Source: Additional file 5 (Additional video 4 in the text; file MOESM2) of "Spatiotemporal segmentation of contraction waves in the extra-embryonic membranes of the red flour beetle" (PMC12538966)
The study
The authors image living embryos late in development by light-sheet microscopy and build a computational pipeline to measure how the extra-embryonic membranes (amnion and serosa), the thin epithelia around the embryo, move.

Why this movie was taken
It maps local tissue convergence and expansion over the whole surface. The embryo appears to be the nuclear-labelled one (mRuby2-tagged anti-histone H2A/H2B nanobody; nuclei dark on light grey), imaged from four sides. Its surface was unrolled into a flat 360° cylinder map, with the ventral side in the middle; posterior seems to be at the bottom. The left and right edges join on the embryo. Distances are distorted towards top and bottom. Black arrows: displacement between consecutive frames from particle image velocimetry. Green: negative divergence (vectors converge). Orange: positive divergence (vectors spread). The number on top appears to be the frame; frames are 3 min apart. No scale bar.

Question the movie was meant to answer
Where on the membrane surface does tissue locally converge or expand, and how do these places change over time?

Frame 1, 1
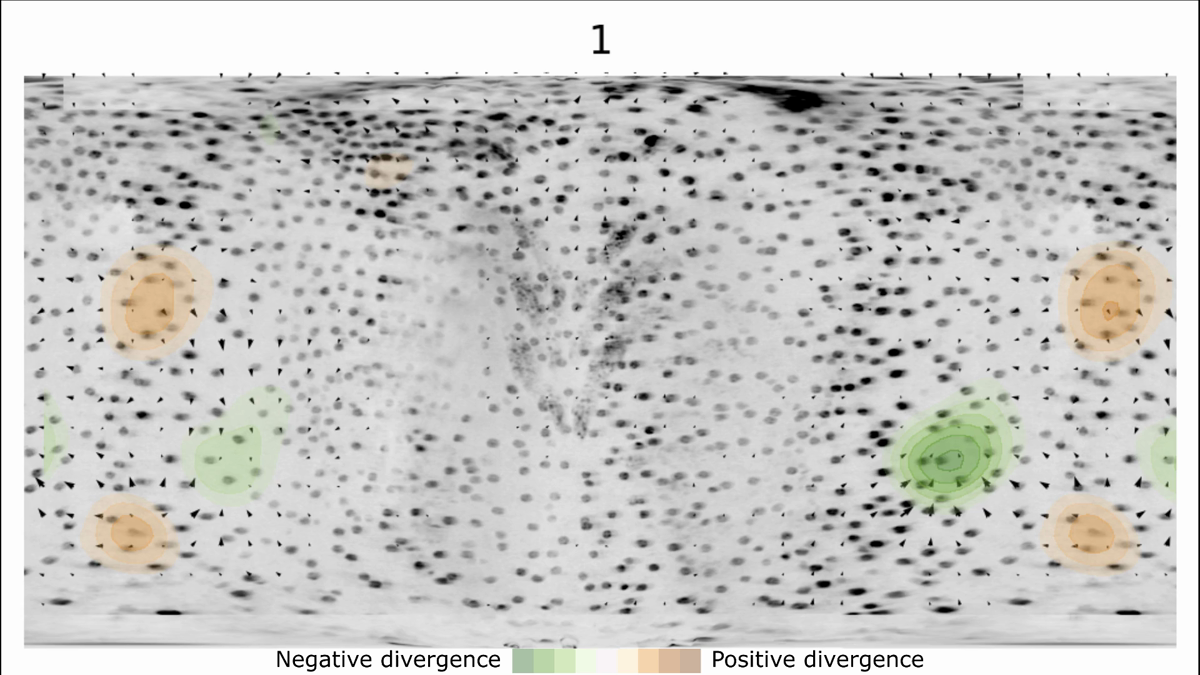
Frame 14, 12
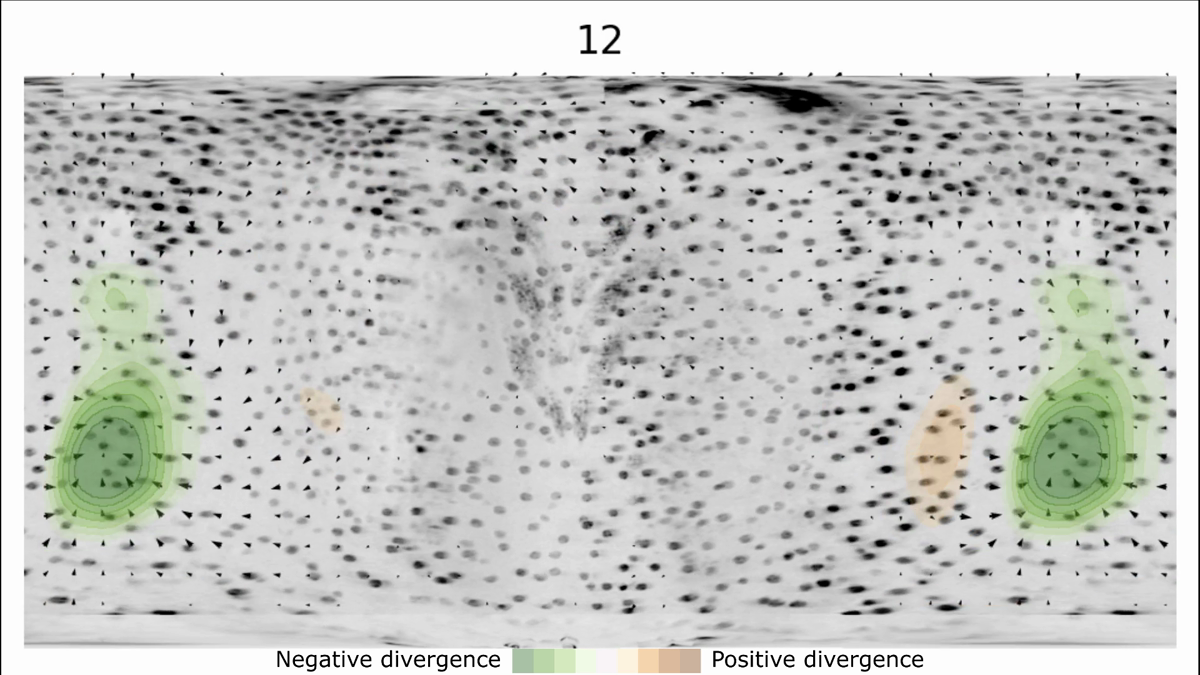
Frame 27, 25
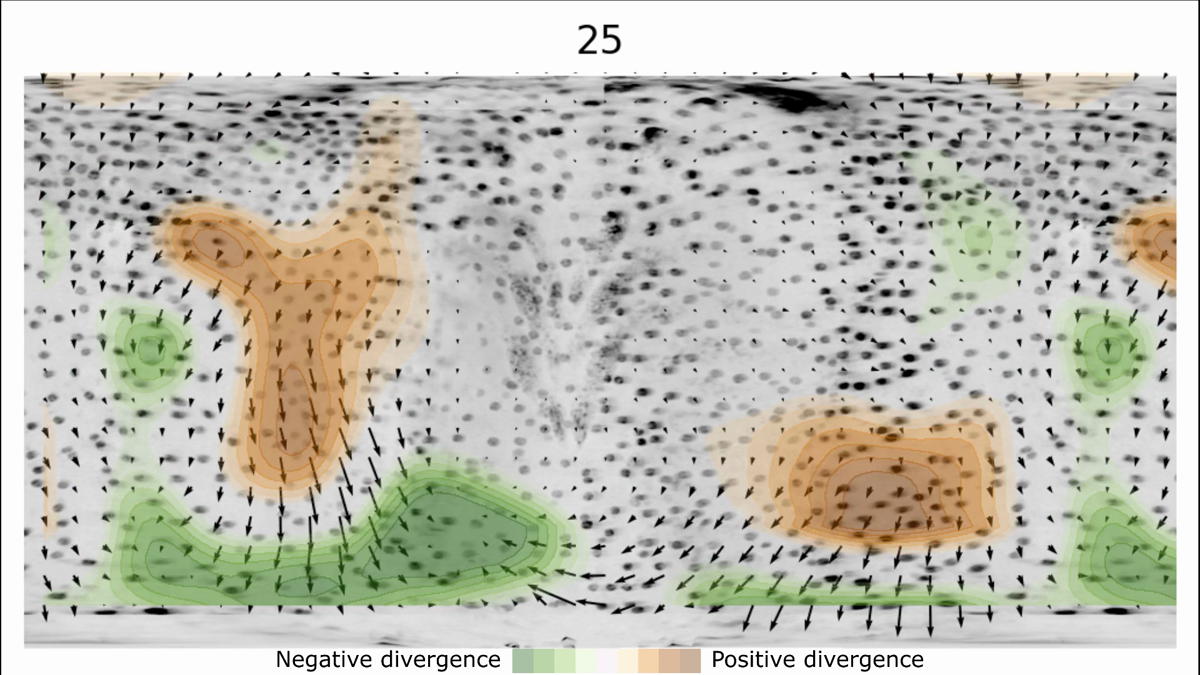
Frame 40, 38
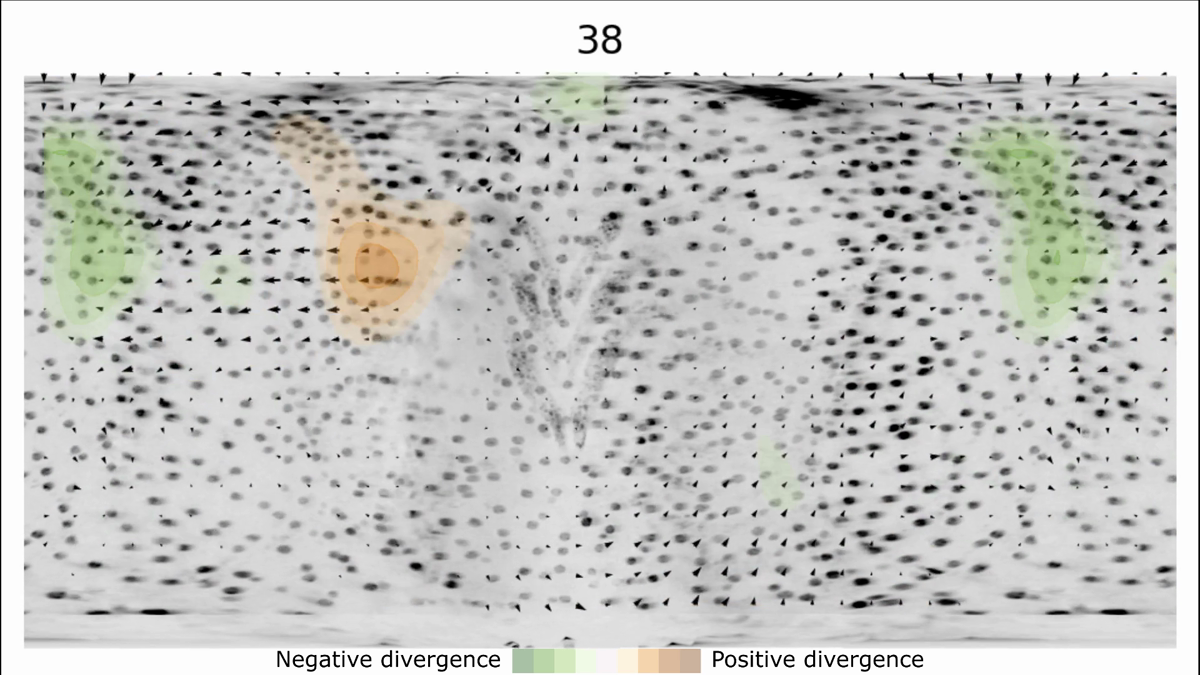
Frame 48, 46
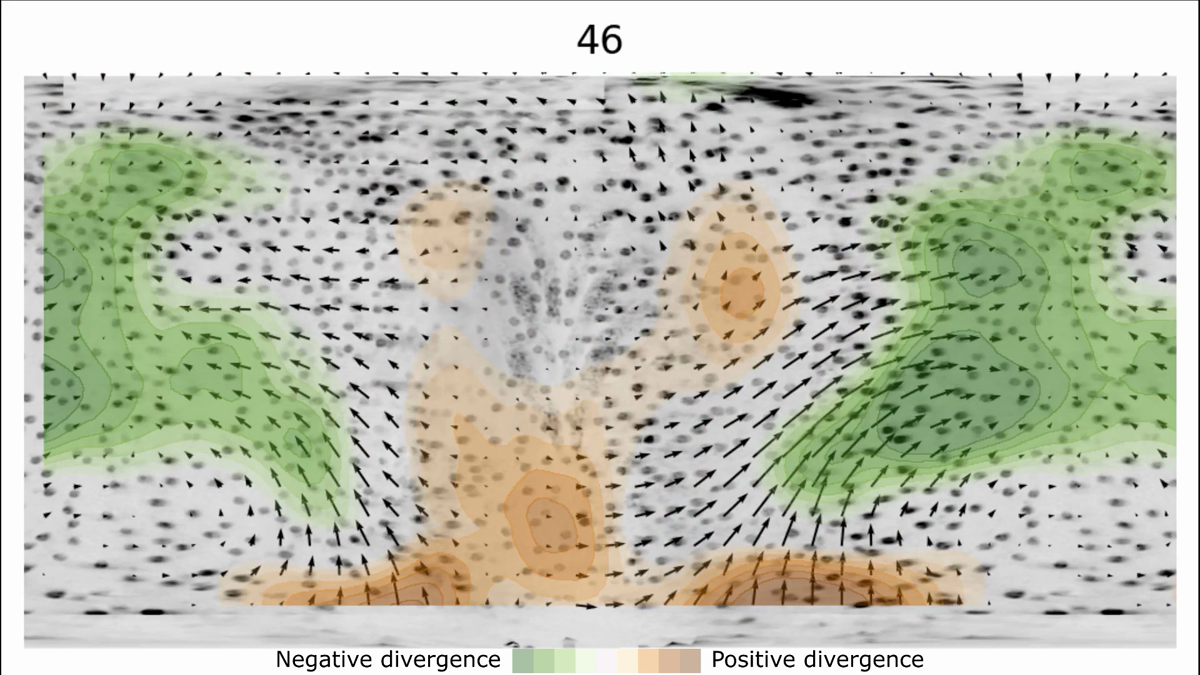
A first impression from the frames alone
Early local pulsing looks like a regular tissue oscillator of about 15-18 minutes, and first surge spacings are near multiples of it. Seen: this flank region converges near clock 1, 7-8, 13-14, 18-19 and 23-24, and spreads near 4-5, 10, 16, 21 and 25. Convergence phases recur every 5-6 frames (15-18 min), more regular than expected from unrelated flickers. Surges start about 51, 30 and 33 min apart, roughly 3, 2 and 2 such periods, then the spacing shortens to about 27 and 21 min. Inference: a local mechanochemical or yolk rhythm may gate the large surges, with only some beats recruiting the whole sheet until the gating breaks down before rupture. The multiples were noticed after the fact and rest on few cycles.

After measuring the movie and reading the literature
Egg membrane patch pulses before the first wave
In one beetle embryo, one flank of the membranes around it converged and spread five times, about 14 to 21 minutes apart, before the first large wave; whether this is a true rhythm is untested in other embryos, and nothing shows that it times the later waves.

The strongest claim that survives is small. In one Tribolium embryo, on one flank of two, the posterior dorsolateral membranes converged five times and spread four times before the first large wave, with 14 to 21 min between like phases. All nine events also appear when nuclei are tracked in the raw projections, which removes the worry that they are made by the vector map or its colours. The two series agree at r = 0.86 after a one-frame offset that I attribute to frame numbering but did not verify.

The tests that matter most are missing or went against the reading. Wave onsets show no reliable preference for a pulse phase: p is 0.64, 0.11 and 0.86 for assumed periods of 5, 5.5 and 6 frames. Only 5.5, the value suggested by the same data, looks favourable. The last 'surge' falls at the rupture line, and in a second embryo (Additional file 3) the waves come 7-10 frames apart by eye, not at multiples of this period. The beat drifts and fades after the first wave. The gating idea is therefore not supported.

Is it an oscillator at all? Spacing is more even than white or short-memory noise gives. Smooth position jitter with no clock does nearly as well: p 0.16 for interval evenness, 0.12-0.22 for the spectral peak and 0.03-0.06 for the autocorrelation peak, although the half-period trough is rarer (0.009-0.03). These values ignore that the most pulsing patch was picked. Five cycles cannot decide.

Is it tissue? Convergence along the embryo axis is as strong as around it, and the mid flank does not follow, which argues against a slip between fused camera views. But the two directions co-vary well in one box (0.74) and poorly in another (0.19), the patch lies where a seam could run, and raw views are not available. The patch is not proven to be fixed either: centroids span about 39 degrees inside a window I set, and the neighbouring dorsal patch often moves earlier.

The first wave's spreading here comes when a beat was due, but this is one event with roughly a two-in-five chance, and the authors place wave origin anterodorsally. Contraction, yolk motion and tissue layer are untested.

The source shows the pulses in its movie, removes small movements from its analysis and does not discuss them. All five figure files were opened; the 3D movie was not viewed. The nearest opened work, PMC3828757, reports rhythmic waves later, in dorsal closure. Seven searches found no report of pre-wave local pulsing.

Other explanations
1. Smooth, memory-free pulsing or pull-and-recoil (~40%; overlaps with active contraction): for, three of four regularity statistics do not clearly reject the smooth-jitter nulls (p 0.03-0.22); against, lag-3 trough p 0.009-0.03.
2. Fusion seam or registration error between views (~20%): for, the patch centre lies ~137 degrees from ventral, near a possible left/dorsal boundary (view angles relative to the embryo not stated), each time point was registered separately, and tracking residuals are ~0.8 px. Against, along-axis convergence and no matching mid-flank signal. Co-variation as low as 0.19 in one box weakens the defence. Decisive test: raw single views, not available.
3. Passive displacement by yolk or embryo below (~25%): the paper names twitching of the embryo proper as a source of spurious detections. Untested.
4. Aliasing of a faster rhythm (~5-10%): 3-min sampling allows a true period near 2.5 or 3.7 min (arithmetic). Untested.
5. PIV or colour-display artefact: rejected by raw nuclear tracks.
Rivals 1, 3 and 4 are not mutually exclusive, so the figures do not sum to 100.

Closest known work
Nearest opened: PMC12538966 (source; same embryo, large waves, small movements filtered out). Left as new: only that, in this embryo, one flank shows five convergence-spreading cycles before the first wave.
PMC3828757 (opened by passages): rhythmic pulses and posterior-to-anterior propagating waves across the Tribolium dorsum after the serosa has contracted dorsally. Same species and rhythmic membrane-related movement; later stage, propagating, amnion and epidermis; no period in the passages read.
PMC4786423 (opened by passages): serosa contracts on its own during withdrawal; no pulses in the passages found.
Not opened, abstract or opening only: PMC4656187 (fly amnioserosa area pulses, 1.5-6 min), PMC3174941 (DRhoGEF2 and amnioserosa pulsation), both; PMC6235569 (damped epithelial oscillations after shear).

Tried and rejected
Dense optical flow was cut off at 26 steps and replaced by nuclear tracking. Gating by integer multiples: not supported. Right flank as replicate: no sustained rhythm. Rhythm between waves (clocks 29-41): much weaker; nuclear autocorrelation only 0.19, 0.26, 0.16 at lags 4-6 in 13 frames, so persistence is undecided. Affine error: disfavoured by mid flank. Seam slip: disfavoured, not excluded. PIV artefact: rejected. Null models and wave onsets were my choices; sensitivity to onset choice was not tested. Corrections to my first version: seven literature searches, not ten; the 0.74 direction correlation was the best of four boxes; 'fixed focus' and 'slightly faster each time' were too strong.

